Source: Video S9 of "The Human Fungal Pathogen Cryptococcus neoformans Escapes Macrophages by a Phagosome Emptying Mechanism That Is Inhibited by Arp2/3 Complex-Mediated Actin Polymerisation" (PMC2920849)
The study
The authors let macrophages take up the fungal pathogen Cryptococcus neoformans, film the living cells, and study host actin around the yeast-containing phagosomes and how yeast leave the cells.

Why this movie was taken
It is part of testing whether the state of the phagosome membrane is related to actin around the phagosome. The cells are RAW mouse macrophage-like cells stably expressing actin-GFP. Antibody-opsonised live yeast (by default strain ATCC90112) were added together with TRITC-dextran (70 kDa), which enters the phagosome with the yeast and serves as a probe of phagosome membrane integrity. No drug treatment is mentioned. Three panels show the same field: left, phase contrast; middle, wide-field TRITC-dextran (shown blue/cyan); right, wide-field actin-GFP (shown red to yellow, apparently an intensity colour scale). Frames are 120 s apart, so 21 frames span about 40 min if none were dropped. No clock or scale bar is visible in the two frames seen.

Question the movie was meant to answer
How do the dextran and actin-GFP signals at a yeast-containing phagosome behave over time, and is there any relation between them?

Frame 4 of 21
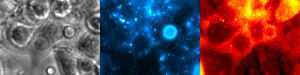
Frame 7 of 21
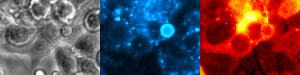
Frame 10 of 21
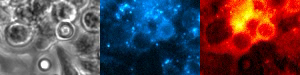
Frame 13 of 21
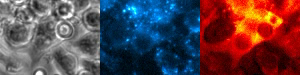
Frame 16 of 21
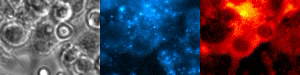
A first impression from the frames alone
The flash appears as a filled disc, then a ring, then nothing. Seen: at frame 9 actin-GFP fills the whole phagosome profile, brighter toward the outer side. At frame 10 the centre has cleared and a ring remains, and by frame 11 little more than a thin edge is left. Inference: actin over the top or bottom may disassemble before actin at the sides, or the shell may open at one pole. A less expected option is that cytosolic actin briefly entered the lumen through a breach and then cleared. The notes treat the disc as a shell without weighing lumenal entry.

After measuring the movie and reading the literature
Actin flash looks solid, then becomes a ring
In one filmed event, when a yeast-holding compartment in a macrophage started to leak, host actin first looked like a solid disc, two minutes later like a ring, and then was gone; an uneven actin shell outside the compartment, seen in blurry wide-field images, probably explains this, but the depth information needed to prove it is missing.

A macrophage phagosome holding one Cryptococcus cell keeps its dextran for eight frames. At frame 9 it looks larger, dextran starts to leave, and actin-GFP jumps. The first reader saw a filled disc, then a ring, then almost nothing. In the pixels that is correct, for one event on one phagosome.

Centre and rim read 427 and 421 at frame 9, 248 and 343 at frame 10, and 208 and 284 at frame 11. Excess over frame 11 has a centre-to-rim ratio of 1.13, then 0.56, with separate intervals; with frame 8 as baseline the frame 9 disc is less flat. Saturation, exposure and centring do not make the disc. Frames 12-15 look like frame 11, so its edge is mostly cytosol around an enlarged dark hole.

What the disc means cannot be settled here. The needed test, a z-stack with lumenal and cytosolic markers during dextran loss, is absent. I favour an external, uneven, changing cage projected by a wide-field microscope. In Video S1 the single full flash frame also raises the centre, though as a ring rather than a flat disc. In the one confocal flash, S2, the lumen stays dark. Fig 1E and Videos S3 and S6 show moving patches and an unclosed cage. Even thinning is disfavoured because phase focus is matched across frames 9-11 while the pattern changes.

Several results go against me. A filled ball fits frame 9 better than caps, 0.98 against 0.92-0.93, and an off-focus cap fits frame 10 slightly better than an even shell. S2 carries no dextran, so it does not test a leaking phagosome. Fig S1 shows both orders, fill to ring and ring-like to fill, so no fixed order of disassembly can be claimed. Lumenal actin therefore stays at about 15%. It would need concentration or polymerisation inside, since the disc is brighter than adjacent cytosol, although not brighter than the thickest part of the cell.

A side observation: dextran is still above background in the disc and ring frames, about 80% and 54% of frame 8 on the display scale, and GFP bleed does not explain it.

The source paper prints this very event, disc and ring included, in Fig 5D without comment, and describes waves and an incomplete cage. The finding is real, probably ordinary, and already visible in print; only the measured profile change is added.

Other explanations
1. Actin-GFP inside the lumen, about 15%. For: dextran is leaving then; the filled ball fits frame 9 best (0.98); actin-GFP is about as large as the 70 kDa dextran (established knowledge). Against: the disc (427) exceeds the surrounding annulus (254) and the later rim (284), although the yeast occupies much of the volume, so passive mixing would not reach it; but a thicker patch in the cell reads 481, so this is not decisive. The hole stays darker than its rim in all 10 later frames after frame 11. The S2 lumen is dark, but S2 has no dextran and so does not test a leaking phagosome.

2. Even shell thinning everywhere, ring made only by focus, about 10%. For: a defocused shell flattens (0.82) and fluorescence focus is unknown. Against: matched phase focus in frames 9-11 and the change of ratio from 1.13 to 0.56.

3. Phagosome swelling or z movement alone, about 5%, though probably contributory. The phase look and hole size change at frames 8-9; phase does not change between 9 and 10.

4. Bleed-through, saturation or exposure, <1%.

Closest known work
Nearest, opened (passages and figures): PMC2920849, the source. Same: this event is printed in Fig 5D, and the moving incomplete cage is described. Left over as new: only the measured change of profile (centre/rim 1.13 to 0.56) in one event, without a tested mechanism.
PMC5900056 (passages opened): Cryptococcus leaving Dictyostelium; cites the source for actin opposing expulsion; no matching flash geometry in those passages.
PMC7744523, PMC10581180, PMC8053999, PMC6134096 (search openings only): F-actin around phagosomes or fungal membrane damage; other particles and questions.
The source credits earlier actin flashing with Listeria and latex beads (its refs 15-16); a title recalled from memory was not found and so was not checked.

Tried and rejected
Drifting phase track discarded. Off-centre S1 frame-12 profile redone. Saturation, exposure jump, GFP bleed into dextran and centring error tested and rejected. Pixel correlation of dextran and actin inside the disc was uninformative. Model fits do not separate external caps from a filled volume, and favour the filled ball at frame 9; frame 10 output was cut off. Reading frame 11's edge as leftover flash rejected because later frames look the same. A test for lumenal entry in a second leaking phagosome could not be run: no other opened movie shows dextran and actin together.

